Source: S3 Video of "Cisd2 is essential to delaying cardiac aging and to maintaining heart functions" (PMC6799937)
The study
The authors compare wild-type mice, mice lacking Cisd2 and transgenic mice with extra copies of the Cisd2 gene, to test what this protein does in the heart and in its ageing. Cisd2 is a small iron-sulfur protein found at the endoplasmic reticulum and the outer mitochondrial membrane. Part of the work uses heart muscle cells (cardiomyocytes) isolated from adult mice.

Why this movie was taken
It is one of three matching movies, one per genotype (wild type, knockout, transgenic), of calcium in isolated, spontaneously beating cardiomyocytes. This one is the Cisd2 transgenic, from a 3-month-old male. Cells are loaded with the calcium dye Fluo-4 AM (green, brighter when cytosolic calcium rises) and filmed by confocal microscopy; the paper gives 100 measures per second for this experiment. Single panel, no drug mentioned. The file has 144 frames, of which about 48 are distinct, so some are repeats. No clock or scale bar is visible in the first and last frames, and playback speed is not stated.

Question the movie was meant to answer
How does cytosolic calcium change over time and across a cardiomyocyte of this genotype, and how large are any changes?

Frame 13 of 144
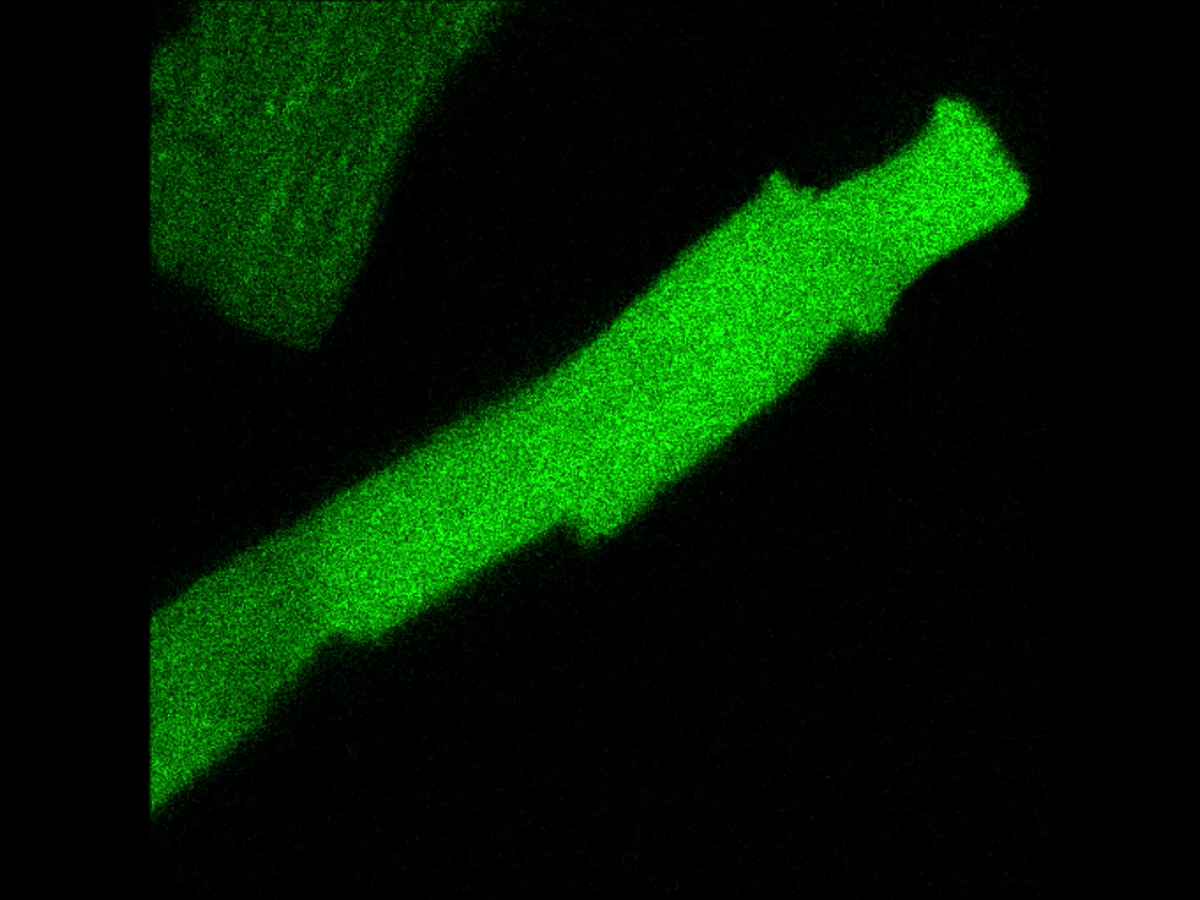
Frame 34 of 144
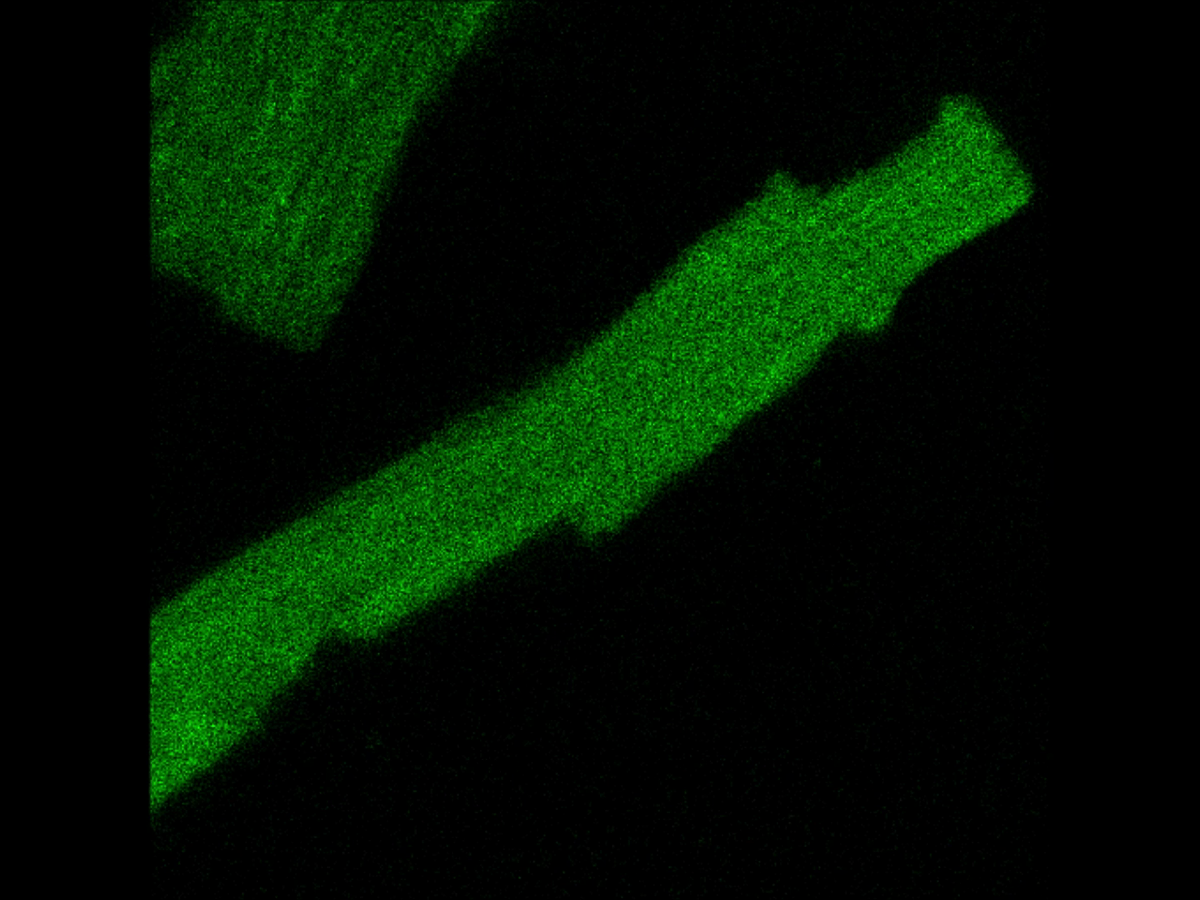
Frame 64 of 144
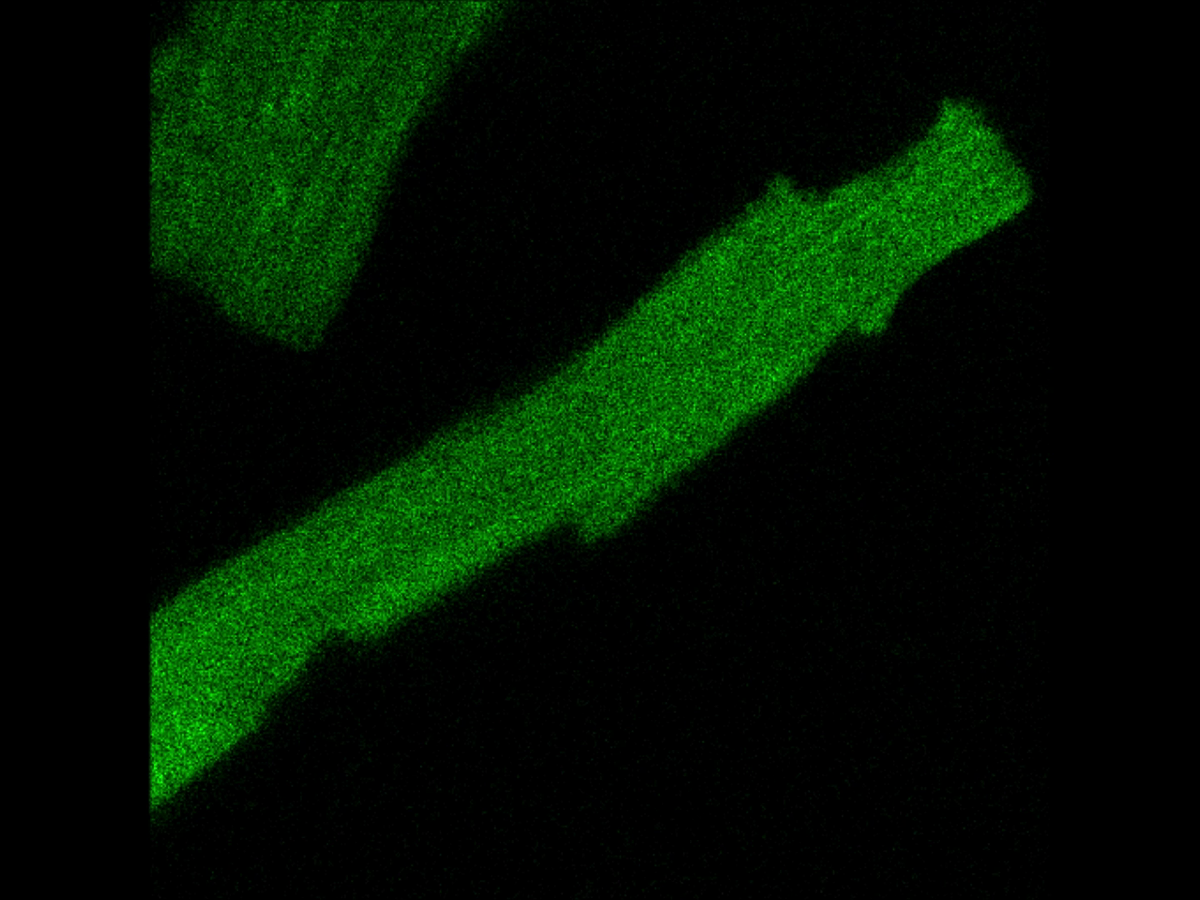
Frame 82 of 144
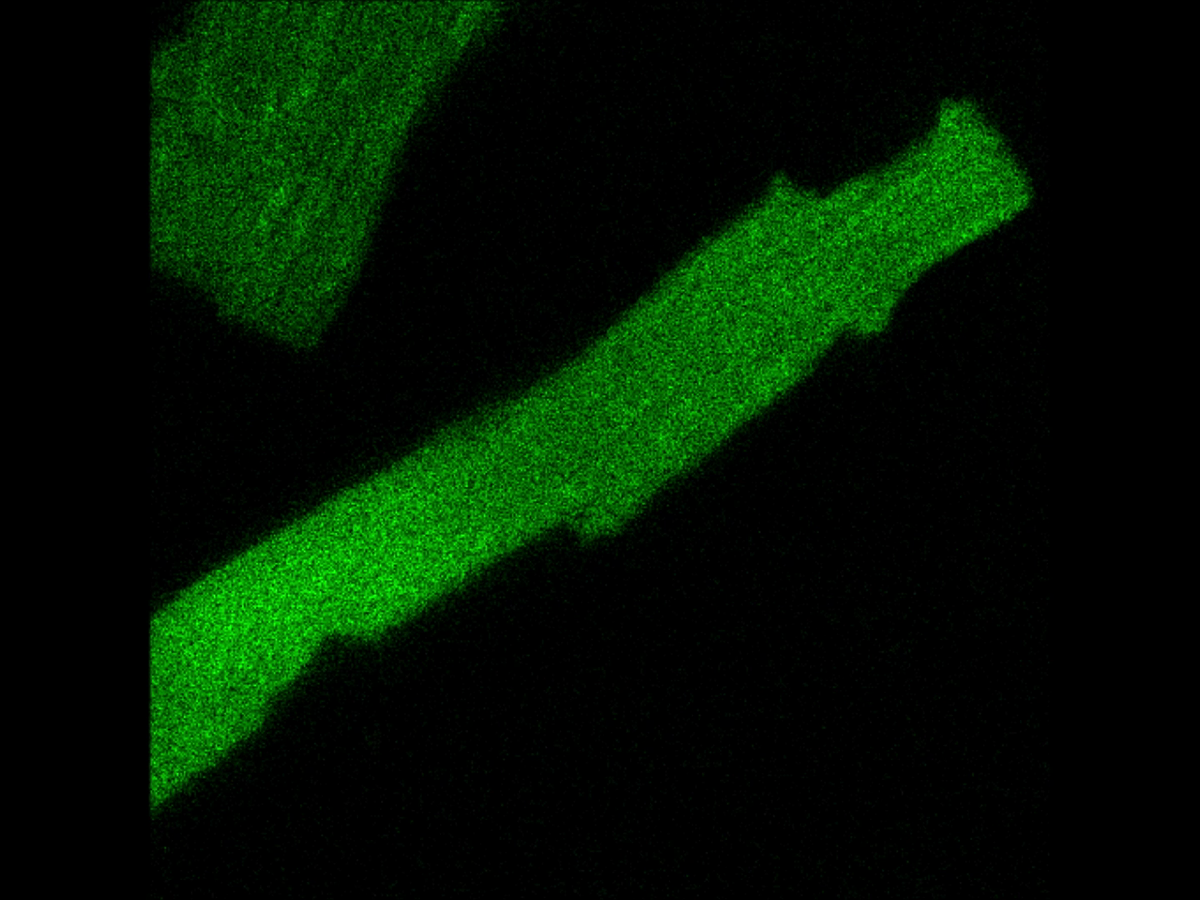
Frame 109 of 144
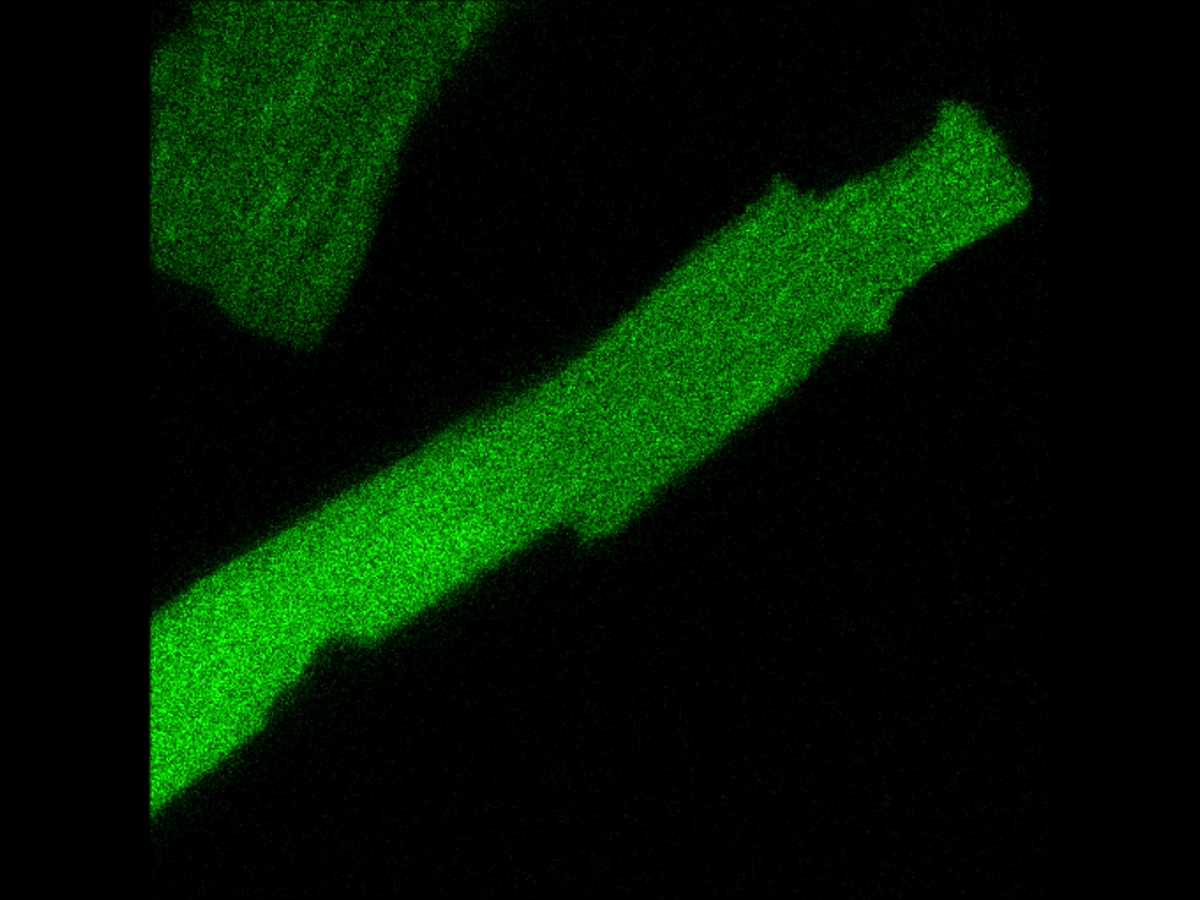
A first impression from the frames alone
Passage of waves into the far stretch follows a sharp recovery-time rule, giving 2:1 and then 3:1 block inside one apparent cell. Seen: the far stretch follows the releases at 13, 37, 58, 79, 106 and 133 and not those at 25, 46, 70, 88, 97, 115 and 124. Counted in recorded images (three file frames each) since the previous wave that passed, failures come at 4, 3, 4, 3, 6, 3 and 6 and successes at 8, 7, 7, 9 and 9. Every outcome with a known history is therefore sorted by one threshold between 6 and 7 images, with no exception. When upstream releases move from about four to three images apart, the block changes from every second to every third wave, as this rule predicts. Brightness upstream does not predict the outcome: the wave at 25 reaches the step as sharp and about as bright as the one at 13, yet stops. Established: calcium waves fail where the store has not refilled or ryanodine receptors are still refractory. Inference: the far stretch needs about twice the recovery time of the rest of the cell, which refires strongly after three images. That looks like a calcium version of conduction block, from a regional difference in SERCA, ryanodine receptors or store content, or from a weak junction. The summary noted the ratios but not the single threshold.

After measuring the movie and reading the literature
Heart-cell calcium waves stop at an unrecovered stretch
In one filmed mouse heart cell (or two cells joined end to end), calcium waves start again and again in the main part, but the stretch leaving the picture fired after only 6 of 13 waves, in each dated case when at least seven recorded images had passed since it last fired.

What cannot be settled comes first. This is one cell, with 13 waves and 12 dated outcomes; the cause of the block, the existence of a cell junction and the stability of the threshold are untested.

Calcium waves arise repeatedly in the main body and run to the lower left, where the cell leaves the field past a notch. The stretch beyond the notch fired after 6 of 13 waves and stayed at rest after 7 of 13. The first reader's list is correct: failures came 3-6 images after the last passage, successes 7-9, 12 of 12 sorted.

Sampling does not explain this. There are 48 distinct images. In 5 of 6 far releases the following image keeps a clear residue that failures lack. Re-timed to arrival at the step, failures lie at or below 5.9 images and successes at or above 6.9, while the interval since the preceding wave does not separate them. The body refired after 8 of 8 three-image intervals. The far stretch therefore behaves like a target that remembers its own last release.

The far transients are also larger in summed area: mean 0.98 against 0.51-0.68 in five body zones, and larger in 5 or 6 of 6 passing waves. Without the two late large events, 4 of 5 zones still differ. Slower removal and refilling would fit, but prolonged release would look alike.

Several measurements speak against a sharp fixed rule. The decisive contrast is two failures at 6 against three passes at 7-8, and both failures are later. The far area rises from 0.80-0.85 in four events to 1.26-1.29 in the last two, so the stretch may have changed. "Every second, then every third" also matches 12 of 12. With back-to-back passes barred and the first wave failing, chance separation is 1 in 21. Lead amplitudes are somewhat lower in failures.

Arrest edges fall in a band, bins 62-72. The rest image shows no boundary, but an end-to-end neighbour is not excluded. Wild-type and knockout movies, one cell each, show no fixed block site; nothing follows about Cisd2.

In the parts looked at, the paper plots only wave amplitude and regular traces (Fig 4A-B); S5 Fig shows Serca2a blots. The nearest paper opened describes wave failure in an acidified end of a myocyte. What is left as new is spontaneous 2:1 to 3:1 following at one border, in one preparation: a real, ordered example of a known kind. Full-rate line scans across the notch with a membrane dye, at varied wave rates, would decide.

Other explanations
(1) Second cell joined end to end, crossed through a weak junction. For: flank notch, fairly constant arrest zone, different kinetics. Against: no boundary and continuous longitudinal streaks in the mean rest image, arrest edges spread over bins 62-72. Not tested by a membrane marker; about 35%. It can coexist with the recovery rule.
(2) Drift: recovery of the far stretch lengthens during the movie. For: both failures at 6 are late, and far areas rise from 0.80-0.85 (4 events) to 1.26-1.29 (2 events). Against: coarse sampling could produce two bright images by chance; resting far signal falls by only a few percent. About 40% as an addition to refractoriness; cannot alone explain the early alternation.
(3) Counting, alternation then every third wave: 12 of 12 but needs a switch placed by hand; about 15%.
(4) Wave strength or origin. Body amplitudes overlap (S 0.72-0.86, F 0.65-0.85); mid-cell origin gives a pass (79) and a failure (88). Lead values are somewhat lower in failures. About 7%.
(5) Missed far releases or scan-order artefact: residual signal argues against it; under 5%.
(6) Transgene effect: untestable, one cell per genotype.

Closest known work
Nearest: PMC5852542 (opened, passages): in rat ventricular myocytes an acidified end zone suppresses waves, and waves often fail to propagate inside it, with slower relaxation there. Same: regional wave failure and slow relaxation in part of one cell. Differs: imposed acidosis; the passages read give no n:1 following or dependence on time since the last passage. What is left as new: spontaneous 2:1 then 3:1 following at one border, sorted by time since the last passage, in one preparation.
PMC3563653 (opened, passages): modelled RyR2 refractoriness and store load give alternans, no waves. PMC7561267 (opened, passages): paced model of subcellular alternans, citing such patterns as widely observed. PMC4290493 (opened, passages): regional differences of calcium decay within myocytes; cites low-probability wave passage between adjacent cells. PMC6062622 (opened, passages): waves and refractoriness in trabeculae, synchrony between cells. PMC8063103 (abstract only): failed calcium propagation in atrial cells. PMC3690898 could not be opened. Older papers on waves between paired cells, cited in PMC4290493, were not read.

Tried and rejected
Preceding interval as predictor (ranges overlap); upstream body amplitude (ranges overlap; lead amplitude somewhat lower in failures); missed far releases (residual signal argues against it); coarse timing as the source of the gap (it survives speeds of 28-70 bins per image); visible border (none, not excluded); fixed-site block in wild type and knockout (not found). Not rejected: counting rule (12 of 12), drift (far area rises late). My earlier statement that nothing points directly to drift was too weak and is corrected here. One search was refused because the allowance had ended.

